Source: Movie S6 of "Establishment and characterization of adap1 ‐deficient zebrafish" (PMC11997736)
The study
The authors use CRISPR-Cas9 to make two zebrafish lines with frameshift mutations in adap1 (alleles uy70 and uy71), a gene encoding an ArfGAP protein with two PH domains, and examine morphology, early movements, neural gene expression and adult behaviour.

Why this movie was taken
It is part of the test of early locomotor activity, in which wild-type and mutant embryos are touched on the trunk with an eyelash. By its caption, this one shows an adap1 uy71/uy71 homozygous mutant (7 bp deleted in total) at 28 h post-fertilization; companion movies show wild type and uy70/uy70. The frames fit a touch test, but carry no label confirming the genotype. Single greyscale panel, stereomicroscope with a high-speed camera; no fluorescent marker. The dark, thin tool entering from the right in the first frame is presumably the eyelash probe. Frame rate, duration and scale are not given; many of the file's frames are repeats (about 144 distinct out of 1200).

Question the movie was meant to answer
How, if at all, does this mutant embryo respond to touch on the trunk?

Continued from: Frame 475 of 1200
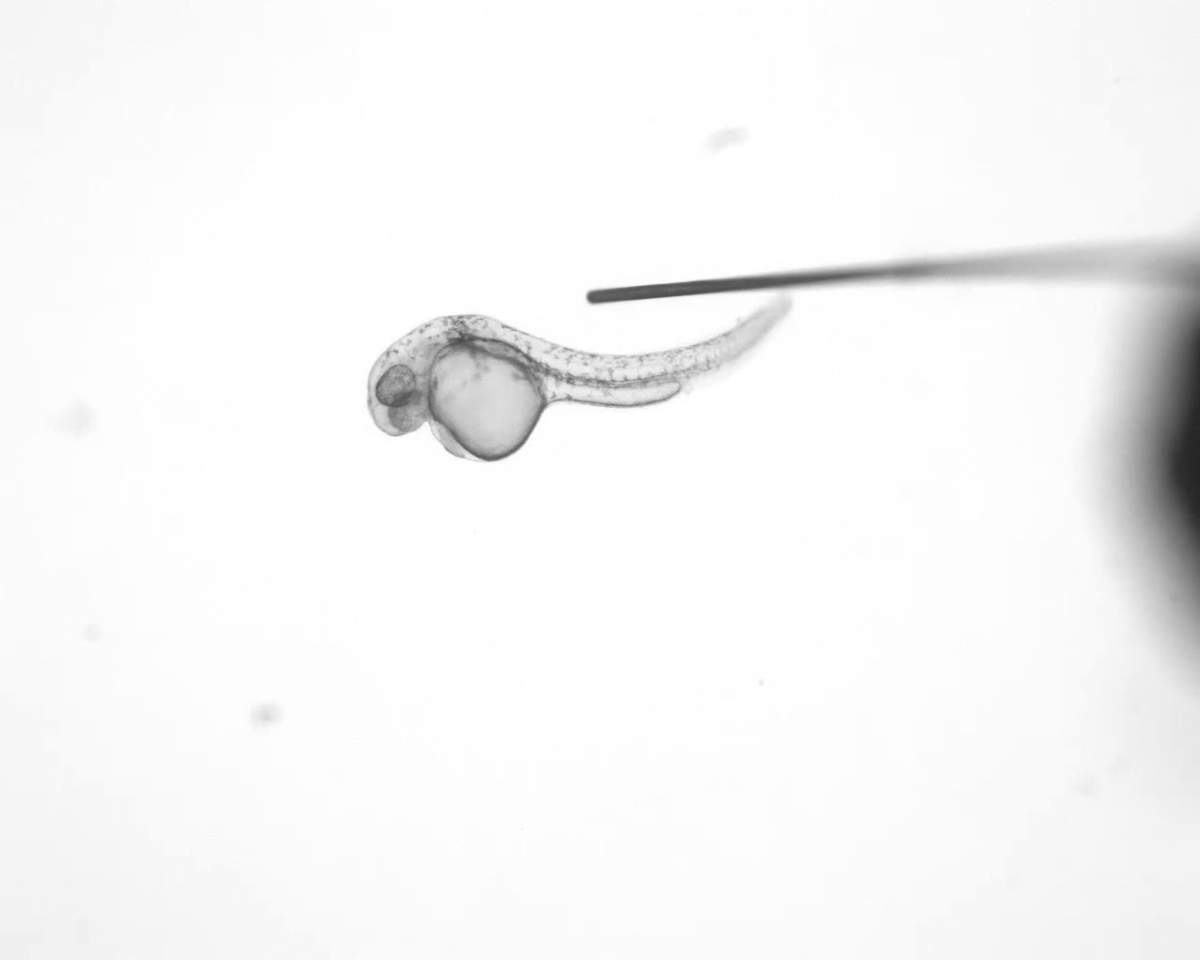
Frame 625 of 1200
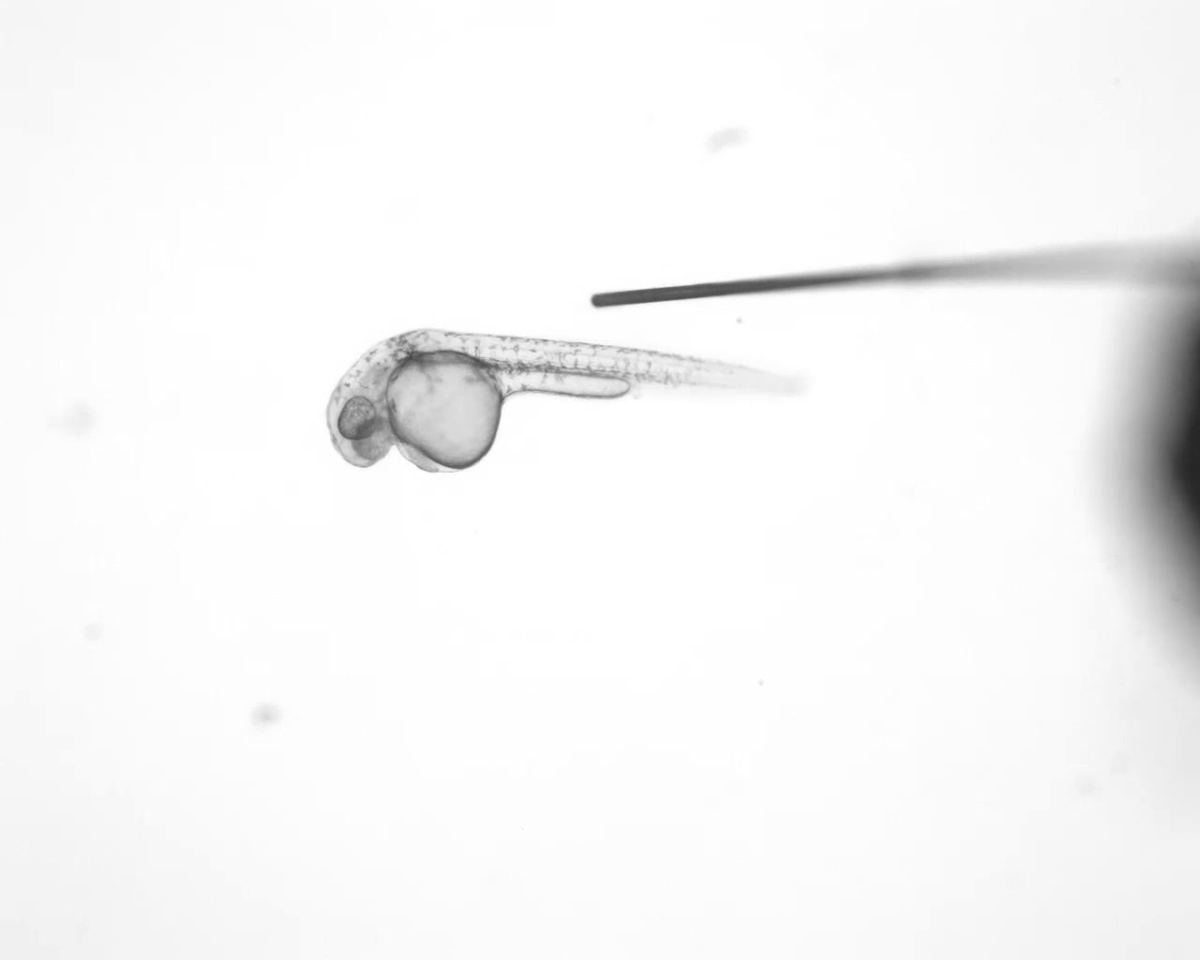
The embryo ends this response without a visible series of swimming strokes: it straightens, glides to a near stop and returns to quiescence. The tail unbends by frame 525, then settles only slightly past straight, with no new bend travelling down the body. Motor drive has probably fallen away, leaving muscle relaxation and the elastic notochord and skin to restore the straight posture.

The embryo moves about 0.4 yolk diameter head-first, mostly before frame 550, then barely drifts. Part of that advance accompanies the tail's return, so a weak final stroke may add to coasting; repeated frames make its timing unreliable. At this small size, viscous drag stops motion soon after thrust ends.

At about 28 h, wild-type zebrafish are only beginning to add swimming to coils, so a short response need not be a defect. If the genotype is as captioned, touch sensing, coiling and recovery persist without Adap1; whether sustained swimming is reduced requires comparison with wild type.

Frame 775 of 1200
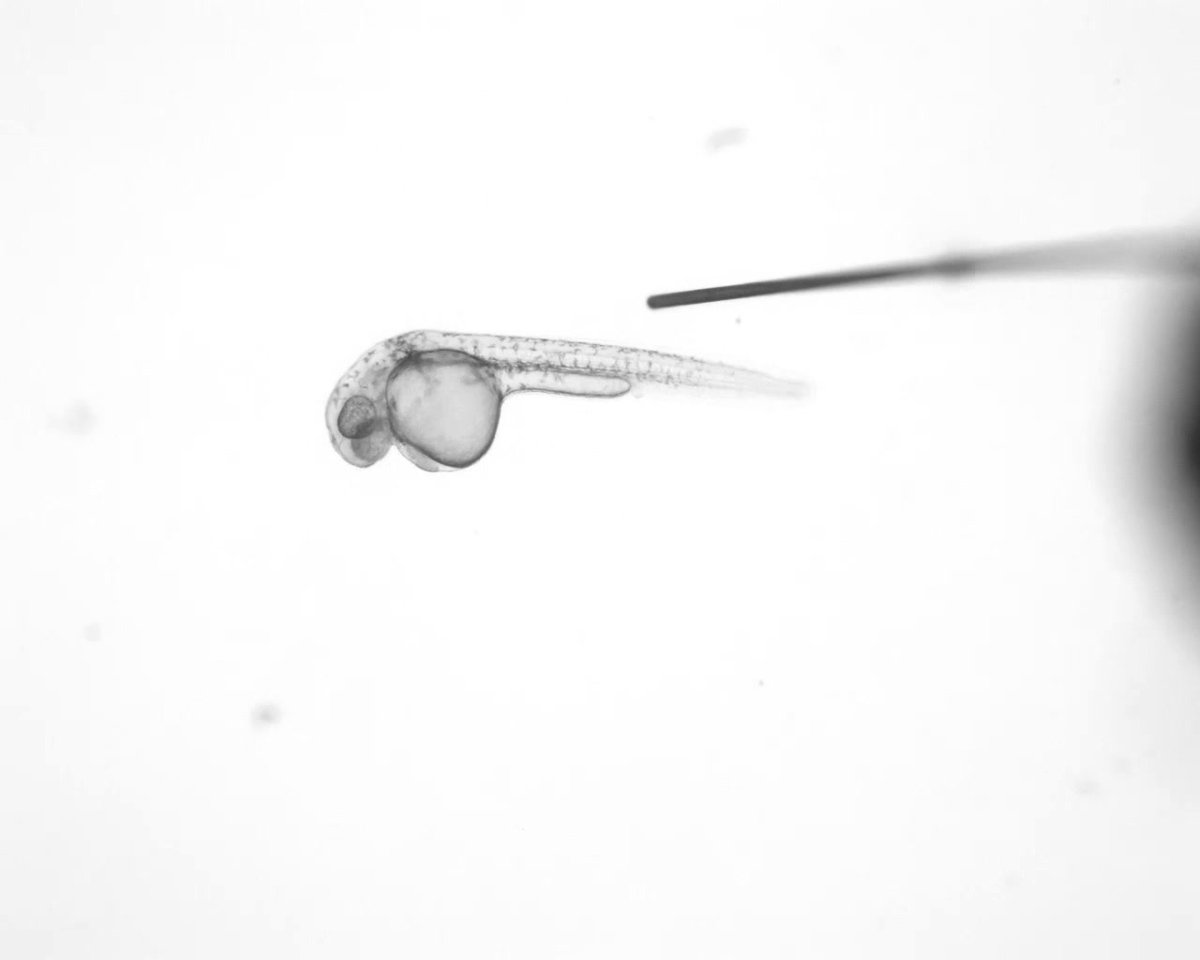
The embryo stays quiescent after its brief response: trunk and tail remain straight, the head-first glide has effectively ended, and no coil or swimming stroke appears in any sampled frame. From about frame 700 the probe draws back tailward, with water still between it and the skin, so the Rohon-Beard endings probably receive no new stimulus. This stillness therefore tests neither fatigue nor habituation.

The lasting quiet suggests that one touch drove a self-limited burst of motor output, with no late after-discharge such as a hyperexcitable circuit might produce. It also strengthens the link between the earlier coil and touch, since the embryo is still both before and after it. The embryo rests on its side, as expected at this age, before the swim bladder inflates and mature balance control develops. If the genotype is as captioned, a return to rest does not require Adap1; subtler differences still need the wild-type comparison.

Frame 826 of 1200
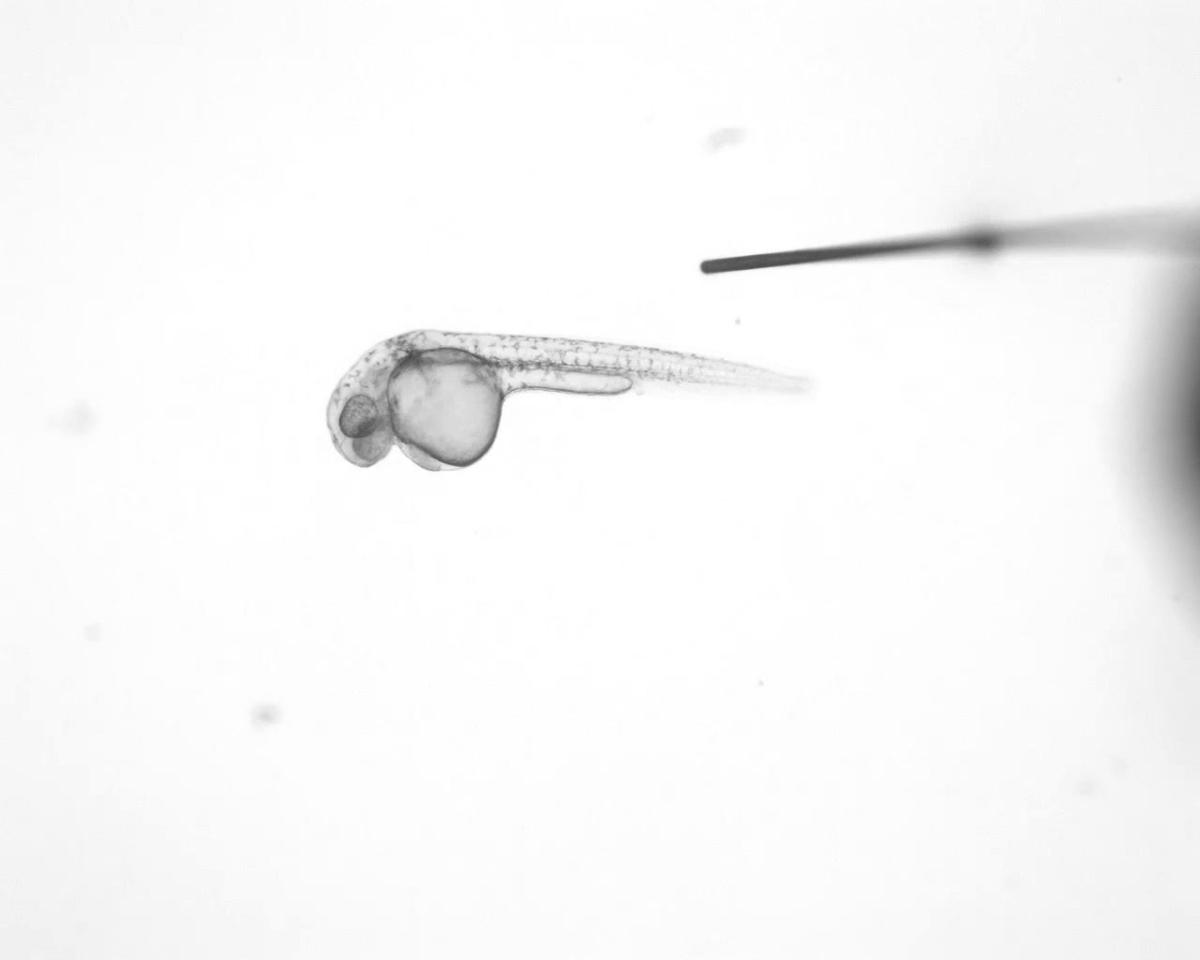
The embryo stays quiescent, with no coil, twitch or swimming stroke, but its straight body begins a very slow shift: the tail eases dorsally by about a tenth of its own thickness while the head almost holds its place. The displacement grows steadily with distance from the head, so the whole body pivots by about half a degree and the tail does not bend. A muscular twitch would normally be abrupt and curve the body. A slow, stiff pivot is more likely passive, probably from water stirred as the probe lifts away or from the embryo settling on its yolk.

The probe rises farther from the dorsal side of the tail and never meets the skin, so the Rohon-Beard endings probably receive no new touch. If the water does move, the flow evokes no visible contraction, which fits the earlier idea that this embryo responds to skin contact rather than to weak flow. It cannot show whether the circuit has recovered its excitability, because only a second contact would test that. The heart, normally beating by this age, is not resolved well enough to judge. Nothing here bears further on the loss of Adap1.

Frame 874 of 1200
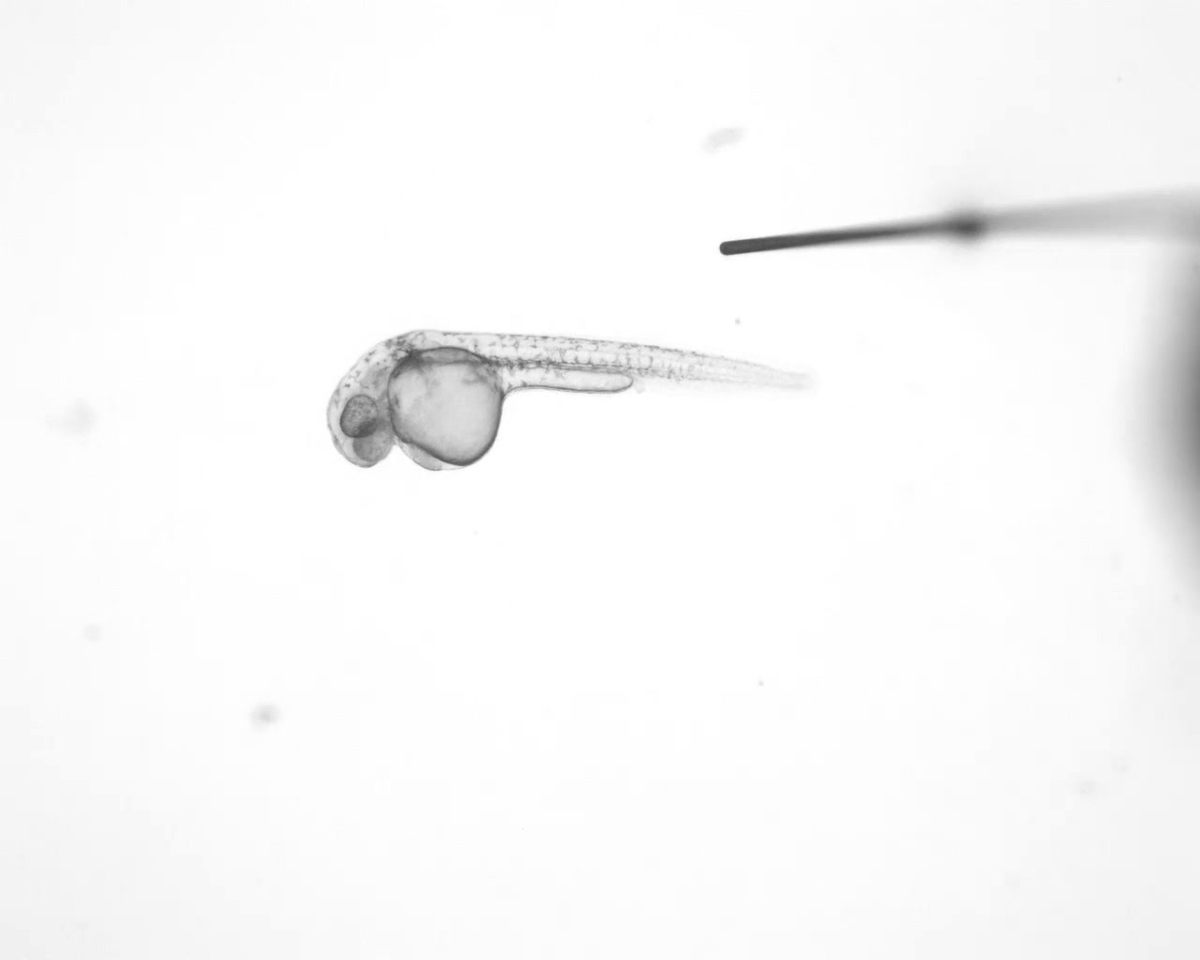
The embryo remains at rest, with no coil, twitch or swimming stroke, while the probe withdraws farther from the dorsal side of the tail. The slow pivot of the body continues: the tail eases dorsally by about another half degree around an almost stationary head, and the body stays straight. With no skin contact, the Rohon-Beard endings probably receive no touch, and no segmental contraction strong enough to curve even the thin, easily moved tail is visible. Weak tone that leaves the body straight cannot be excluded, but a passive cause remains more likely.

The head gains no ground head-first, so the thrust of the response is spent and the embryo is not leaving the touched site by slow swimming. This extends the post-touch quiet only modestly, because several of these frames repeat and the real time elapsed is unknown. It still favours a single, self-ending motor burst over recurrent or spontaneous coiling. Without a second touch, it adds nothing about excitability or about the loss of Adap1.

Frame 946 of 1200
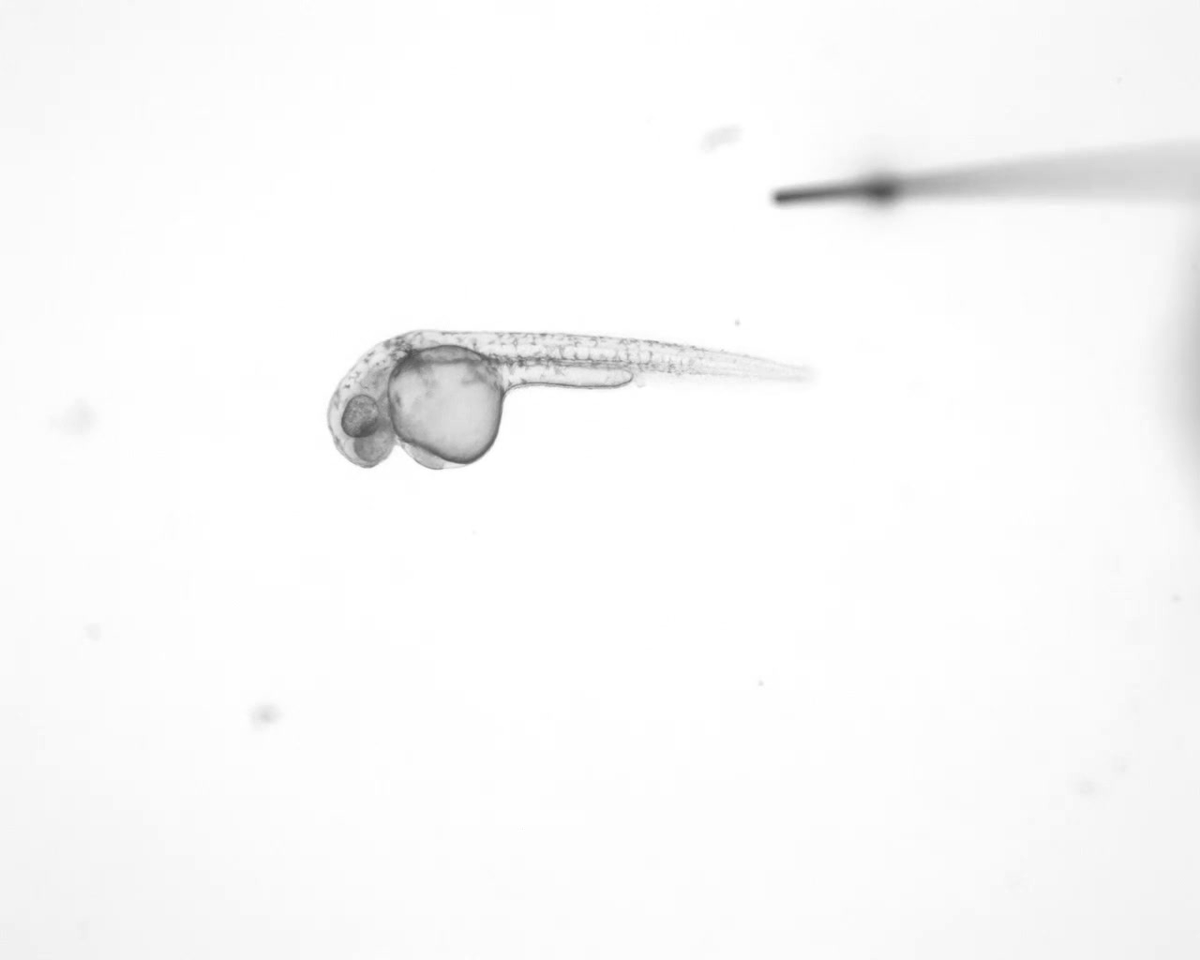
The embryo stays quiescent, with no coil, twitch or swimming stroke in any sampled frame. The tail eases on dorsally by less than its own thickness. The yolk moves a little in the same direction, the trunk more and the tail most, while the head stays put: the straight body is pivoting about the head by roughly one degree. So stiff and gradual a shift, with no bend travelling along the trunk, is more likely passive than muscular, though weak muscle tone cannot be excluded. Its cause is open. A speck just dorsal to the tail does not follow it and shifts slightly the other way, which gives no support to local flow carrying the tail; slow settling or rolling of the body on its yolk is at least as likely.

The probe withdraws farther and out of the focal plane, so the Rohon-Beard endings probably receive no new stimulus. Any water it still stirs evokes no contraction, in line with the earlier contrast between contact and flow. The interval says nothing new about loss of Adap1.

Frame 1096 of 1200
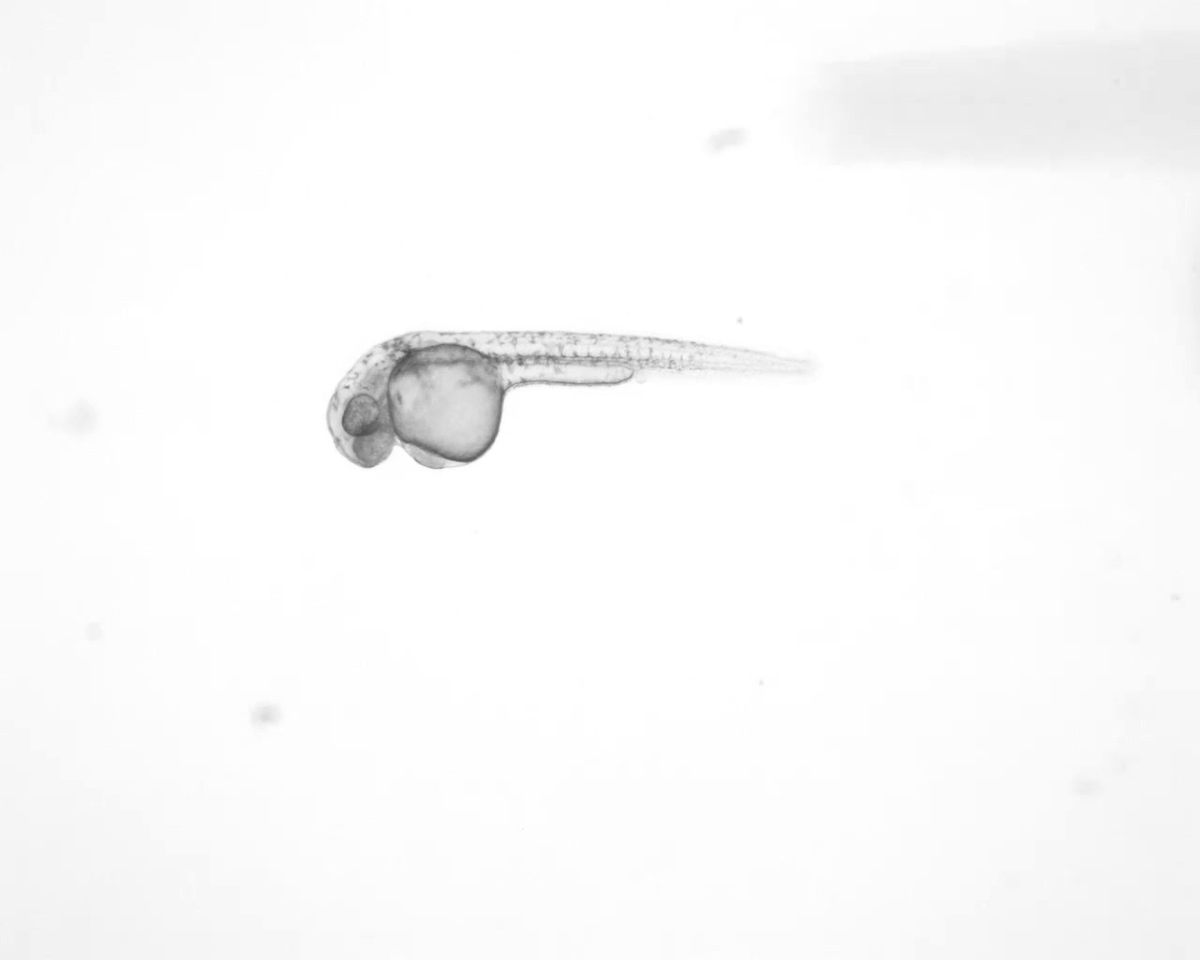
The embryo stays quiescent as the probe leaves the water: no coil, twitch or swimming stroke appears in any sampled frame. The dark knot on its shaft, likely the meniscus, reaches the tip and disappears between frames 971 and 996; a blurred shadow, probably the probe or its holder above the water, remains. At that moment the head, yolk and trunk shift together by about 2% of a yolk diameter. A shift shared by the head, which has no swimming muscle, is not a contraction; it is a small jolt or a change in how the water surface bends the light. The same disturbance evokes no visible response, although its strength at the skin is unknown.

The body also pivots about another degree, carrying the tail slightly farther dorsally. Specks near the tail and probe shift while the meniscus is pulled up, then return to their places when it lets go, which fits surface distortion better than flow. The pivot continues after the probe has left and the specks are still, so slow settling of the embryo on its yolk is now the better guess than water drawn by the probe.

The visible record is one touch, one brief coil-and-counter-bend response, then rest. Nothing new bears on loss of Adap1.

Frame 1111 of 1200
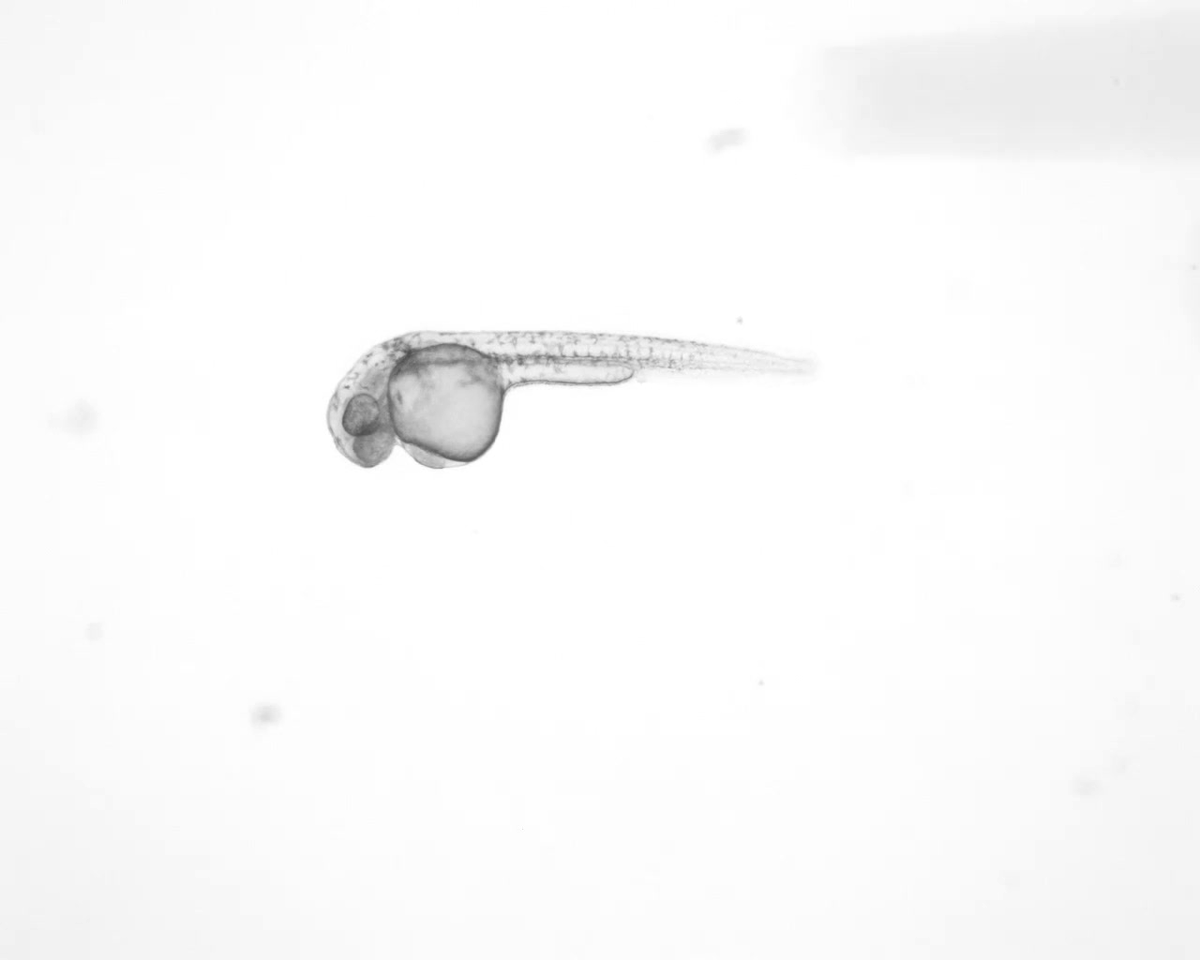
The embryo remains at rest: head, yolk, trunk and tail hold their outline and position, with no coil or twitch. Any further pivot of the body is too small to separate from frame-to-frame variation, and the speck beside the tail is still. This interval probably holds only a few distinct images, too few to show that the slow pivot has ended.

The blurred shadow of the probe or its holder still lies over the field and shifts slightly, and evokes no movement. Retinal circuits are probably not yet driving behaviour, but that does not make the embryo blind to light: by about 30 h, zebrafish embryos are known to contract after an intense flash [PMC12338983]. So faint and slow a shadow is no real test of either sense, and the lack of response needs no special explanation. Nothing new bears on loss of Adap1.

